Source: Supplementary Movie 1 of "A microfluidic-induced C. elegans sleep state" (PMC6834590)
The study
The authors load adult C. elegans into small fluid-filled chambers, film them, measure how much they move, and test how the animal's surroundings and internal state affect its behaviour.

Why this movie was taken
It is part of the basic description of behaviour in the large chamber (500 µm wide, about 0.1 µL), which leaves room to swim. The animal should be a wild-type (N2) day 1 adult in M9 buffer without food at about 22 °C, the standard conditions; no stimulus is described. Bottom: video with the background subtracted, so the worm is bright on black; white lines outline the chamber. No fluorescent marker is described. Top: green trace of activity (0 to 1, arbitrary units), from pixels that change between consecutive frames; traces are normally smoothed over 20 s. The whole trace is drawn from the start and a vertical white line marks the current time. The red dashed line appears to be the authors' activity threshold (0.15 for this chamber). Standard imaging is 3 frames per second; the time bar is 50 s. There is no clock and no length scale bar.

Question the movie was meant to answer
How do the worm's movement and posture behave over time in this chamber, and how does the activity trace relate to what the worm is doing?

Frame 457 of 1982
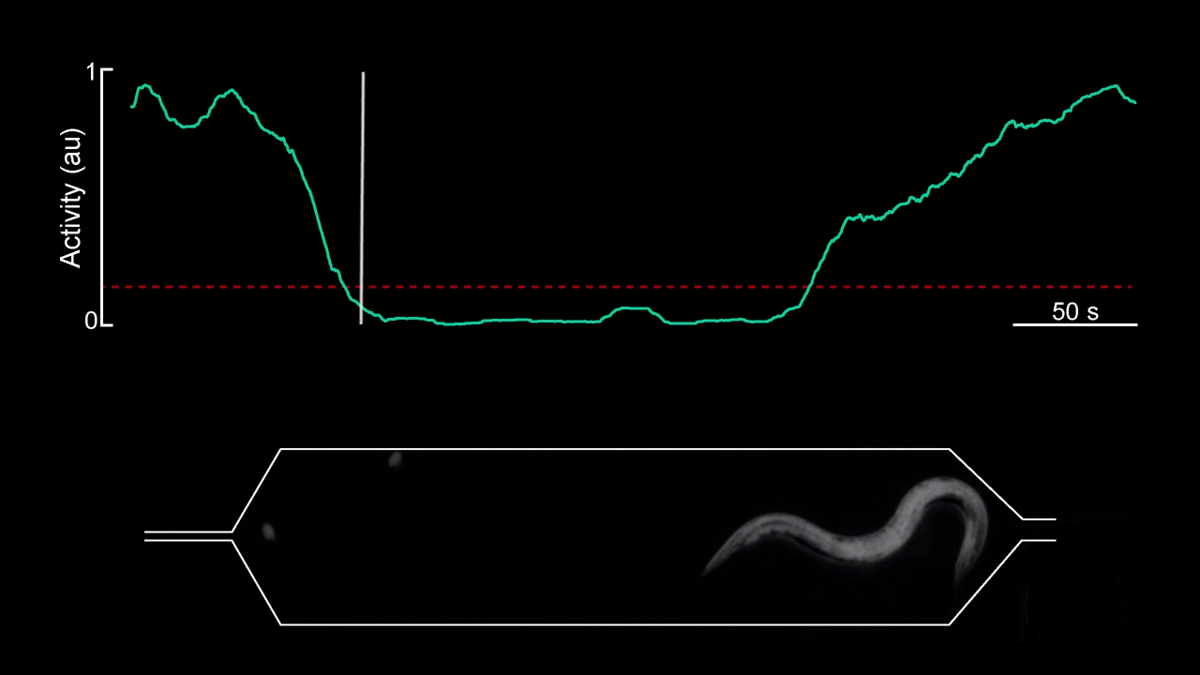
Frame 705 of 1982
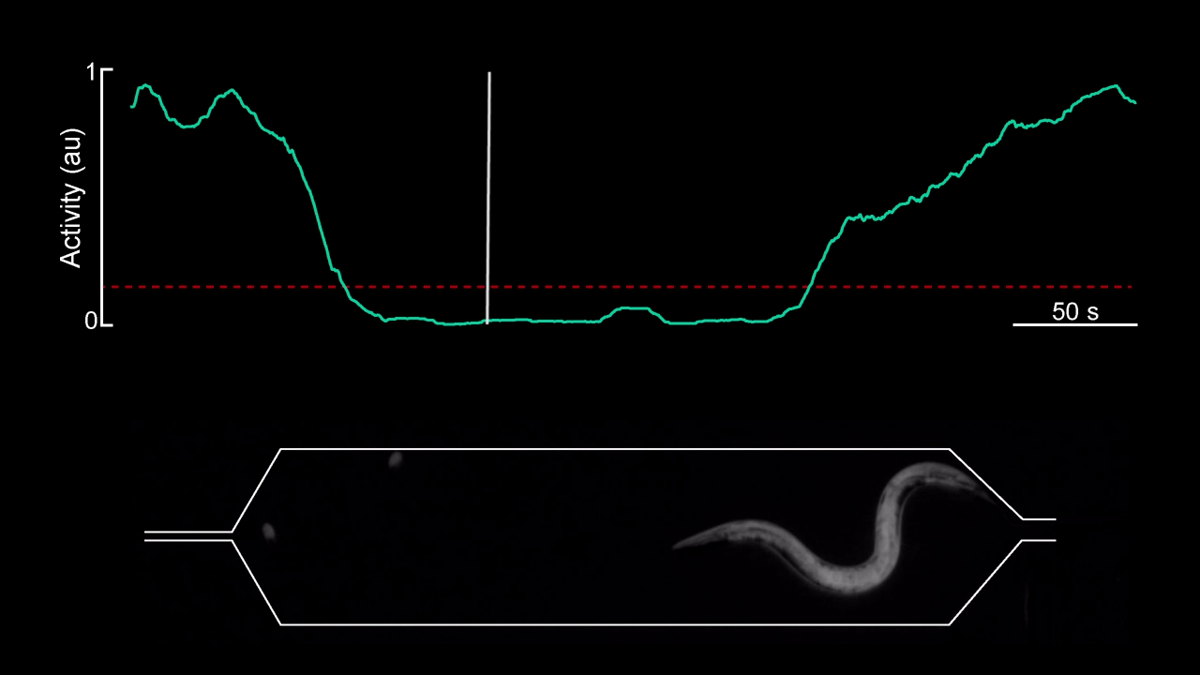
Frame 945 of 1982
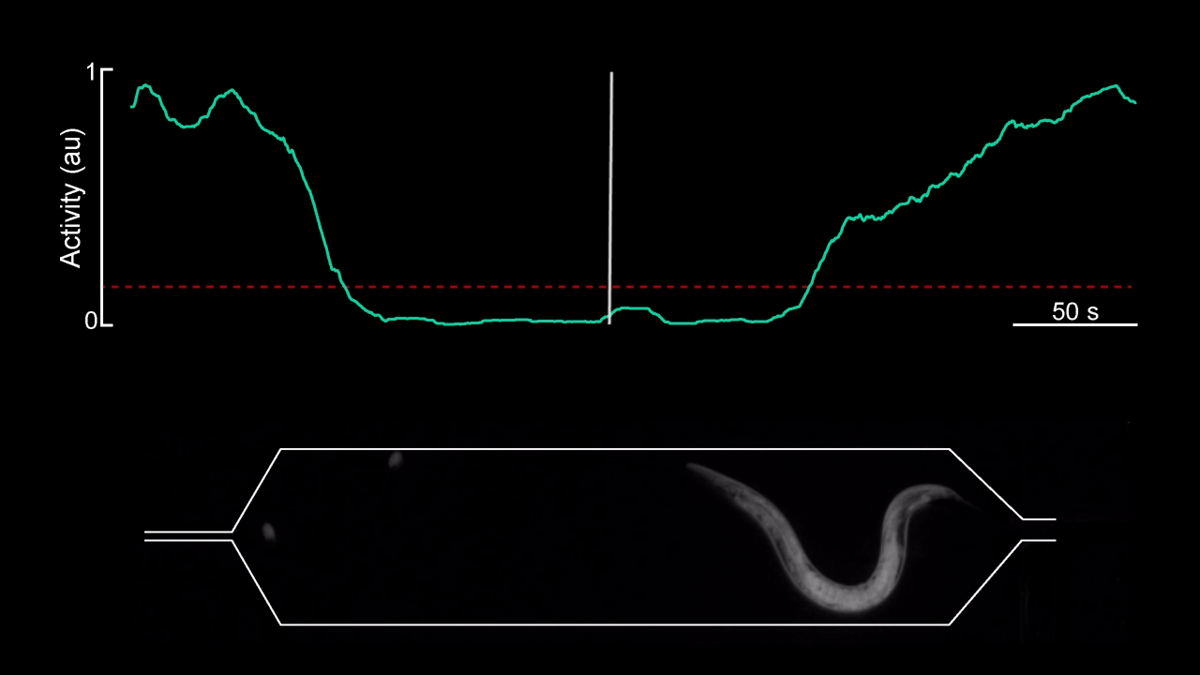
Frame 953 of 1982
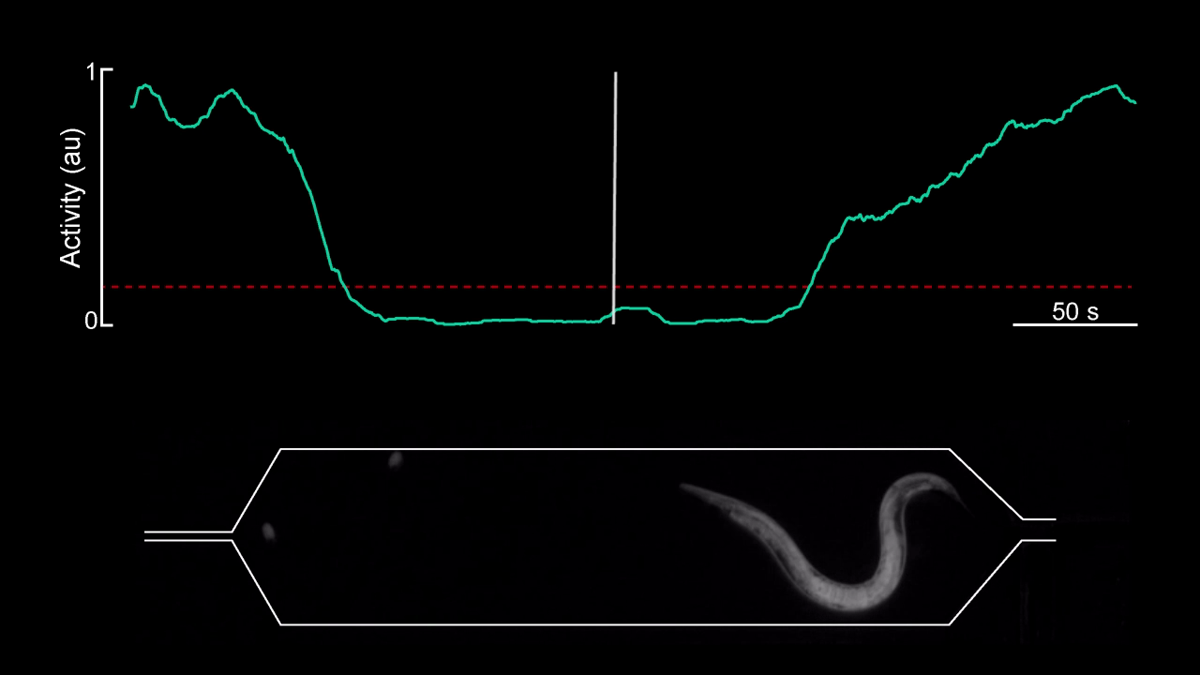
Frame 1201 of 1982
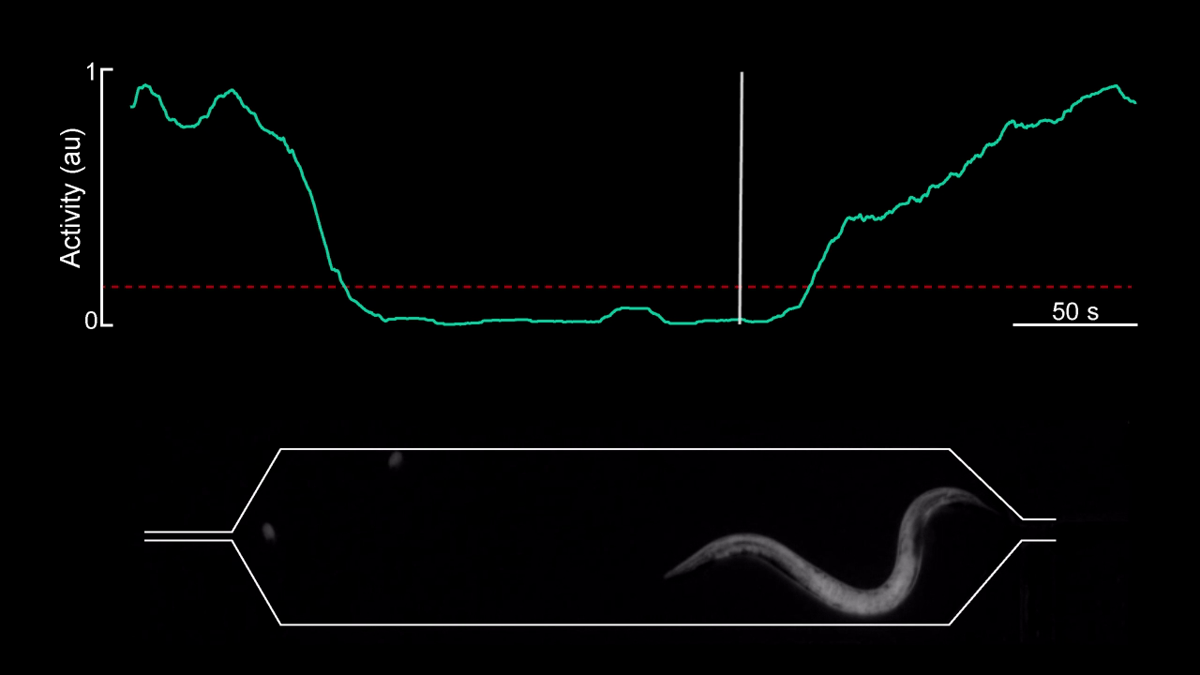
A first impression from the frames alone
Slow postural creep changes sign after the brief movement, although the anterior starts from almost the same posture. Seen: at frames 705 and 1017 the head lies in nearly the same place and the S is broadly similar. Over about 50 s after 705 the anterior flattens, the head swings toward the near side wall and the midbody bend deepens. Over about 46 s after 1017 the head instead edges the other way and the midbody bend opens. Inference: passive elastic recoil or steady drift should push a similar posture the same way both times. The sign change is therefore a natural control favouring actively set muscle tone that the brief movement re-sets, so the quiescence may have two sub-phases. Caveat: tail contact with the tapered wall differs between the two periods and could alter passive forces.

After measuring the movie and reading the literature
Sleeping worm's bend reversal is mostly gradual
In the one sleep bout filmed, the worm's bends slid slowly tailward; a brief mid-bout movement abruptly re-bent the front (and slightly the rear), but the midbody bend had already almost stopped deepening before it and opened only gradually afterwards.

This rests on one sleep bout with one brief movement in one worm, and no control for cause exists in the paper's movies. The first reader saw bends creep one way before the movement and the other way after, and inferred re-set muscle tone. I traced the midline in every distinct image, about 1.7 s apart.

The net signs are as described. The midbody bend deepens by 10 degrees per 100 file frames before and opens by 11 after; head direction reverses. The midbody change is gradual. Deepening faded from about frame 800, was near zero at 989-1045, then became opening. One parabola fits better than two lines broken at the movement (1.50 vs 2.30 degrees), and pre-movement data alone peak at 911, before movement starts at about 941. That fit overpredicts the later opening.

The front differs: there the movement is a true break. A head flick changes the anterior bend by about 33 degrees; the posterior jumps by 16 and the midbody by 6. Afterwards the anterior does not creep steadily backwards: the first 20-80 pixels keep flattening until 1105, and most of the net reverse is one 8-degree step at 1125-1133. The posture at 1013 is also closer to 917 than to the 700s, so the 'natural control' compares unmatched shapes.

Both periods share a slow tailward shift of the bend pattern: the crest goes from 191 to 233 pixels behind the head and the next inflection from 244 to 297, about 0.8-1.0 µm/s, while body texture stays within 6 pixels and debris is still.

Some results go against my reading. Of 11 fixed body segments, 7-8 keep their sign across the movement, but 3-4 change. Frame 950 is the best breakpoint for most measures, and the bend pattern steps slightly headward there. So some change at the movement remains. Whether the drift is weak muscle activity or passive unloading, with the tail near the wall, is untested.

Three other movies were opened; none has a comparable bout. The paper mentions drift and twitches but plots only activity, bouts and mean unsigned curvature. Creeping and gradual relaxation around adult sleep (PMC7939084) and slow relaxation of some actively held bends in larvae (PMC4099128) are published. The two-phase tone reading is not supported. What remains is a measured slow bend drift plus a discrete re-bend in one bout, a small new case of known behaviour.

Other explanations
A. Whole-body muscle tone re-set with two quiescent sub-phases (reader). For: anterior and head direction break at the movement (two lines 1.99 and 2.15 deg RMS vs quadratic 5.60 and 9.85); posterior bend jumps too; 3-4 of 11 segments change sign. Against: midbody bends over gradually and peaks early, 7-8 of 11 segments keep sign, the front 20-80 px keeps its sign, postures are unmatched. About 15%; a re-bend by the twitch is shown, a change of tone state is not.
B. Passive viscoelastic relaxation plus wall contact as driver of the drift. For: posterior bend opens in both periods (-165 to -95 deg net); the tail is near or on the taper; a jump at about 661 changes tail position and midbody together. Against: midbody deepens by about 67 deg (72 to 139), which needs load from elsewhere. About 40%, and it is compatible with the description above; active drive is not shown.
C. Stage drift, flow or rotation. Against: debris still; bend angles ignore rotation. It adds to head direction (mean body angle -5.8 vs -1.9 deg/100 frames). Under 5% as whole cause.
D. Segmentation or frame handling. Against: main signs agree at three settings; texture check. It does affect 110-140 px, where one setting disagrees. Under 5%.

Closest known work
Nearest: PMC7939084 (Lawler 2021, opened by search words). Adult worms in microfluidics slow with brief pauses and 'slow, creeping motion', then adopt a relaxed posture over about 1 min. Same: slow posture change around adult sleep. Differs: creep leads into sleep; the passages read give no within-bout bend drift or twitch comparison. Left as new: only the measured tailward bend drift and re-bend inside one bout.
PMC4099128 (Tramm 2014, opened): larval lethargus; bent points freeze first, some slowly relax, remaining bends are actively maintained by muscle calcium. Same: slow relaxation and the active-tone idea. Differs: larvae, bends called static during bouts.
PMC6736843 (opened): RIS activation freezes posture with muscle tone kept. Differs: 10 s optogenetic stops.
PMC6834590 (source, opened): drift and twitches mentioned.
PMC7252393 (listing only, not opened): head movement in sleep treated separately.

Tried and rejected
Posture match 705 vs 1017: rejected, 917 is closer. Claim that no fixed segment reverses: rejected by the finer 30-px test, 3-4 of 11 do. Claim that the movement re-bent the anterior only: rejected, the posterior jumps by 16 deg. Breakpoint scan: 950 wins for most measures; decisive for anterior and head, not for the midbody. Fractional body position: replaced by distance from the head because the dim tail changes measured length. Stage drift or flow and tissue slip in coordinates: rejected. Movie 2: up to 0.7 px regional shift in about 30 s, but the worm is too straight to test a bend; its image difference rising with lag not used because lighting drift was not separated.

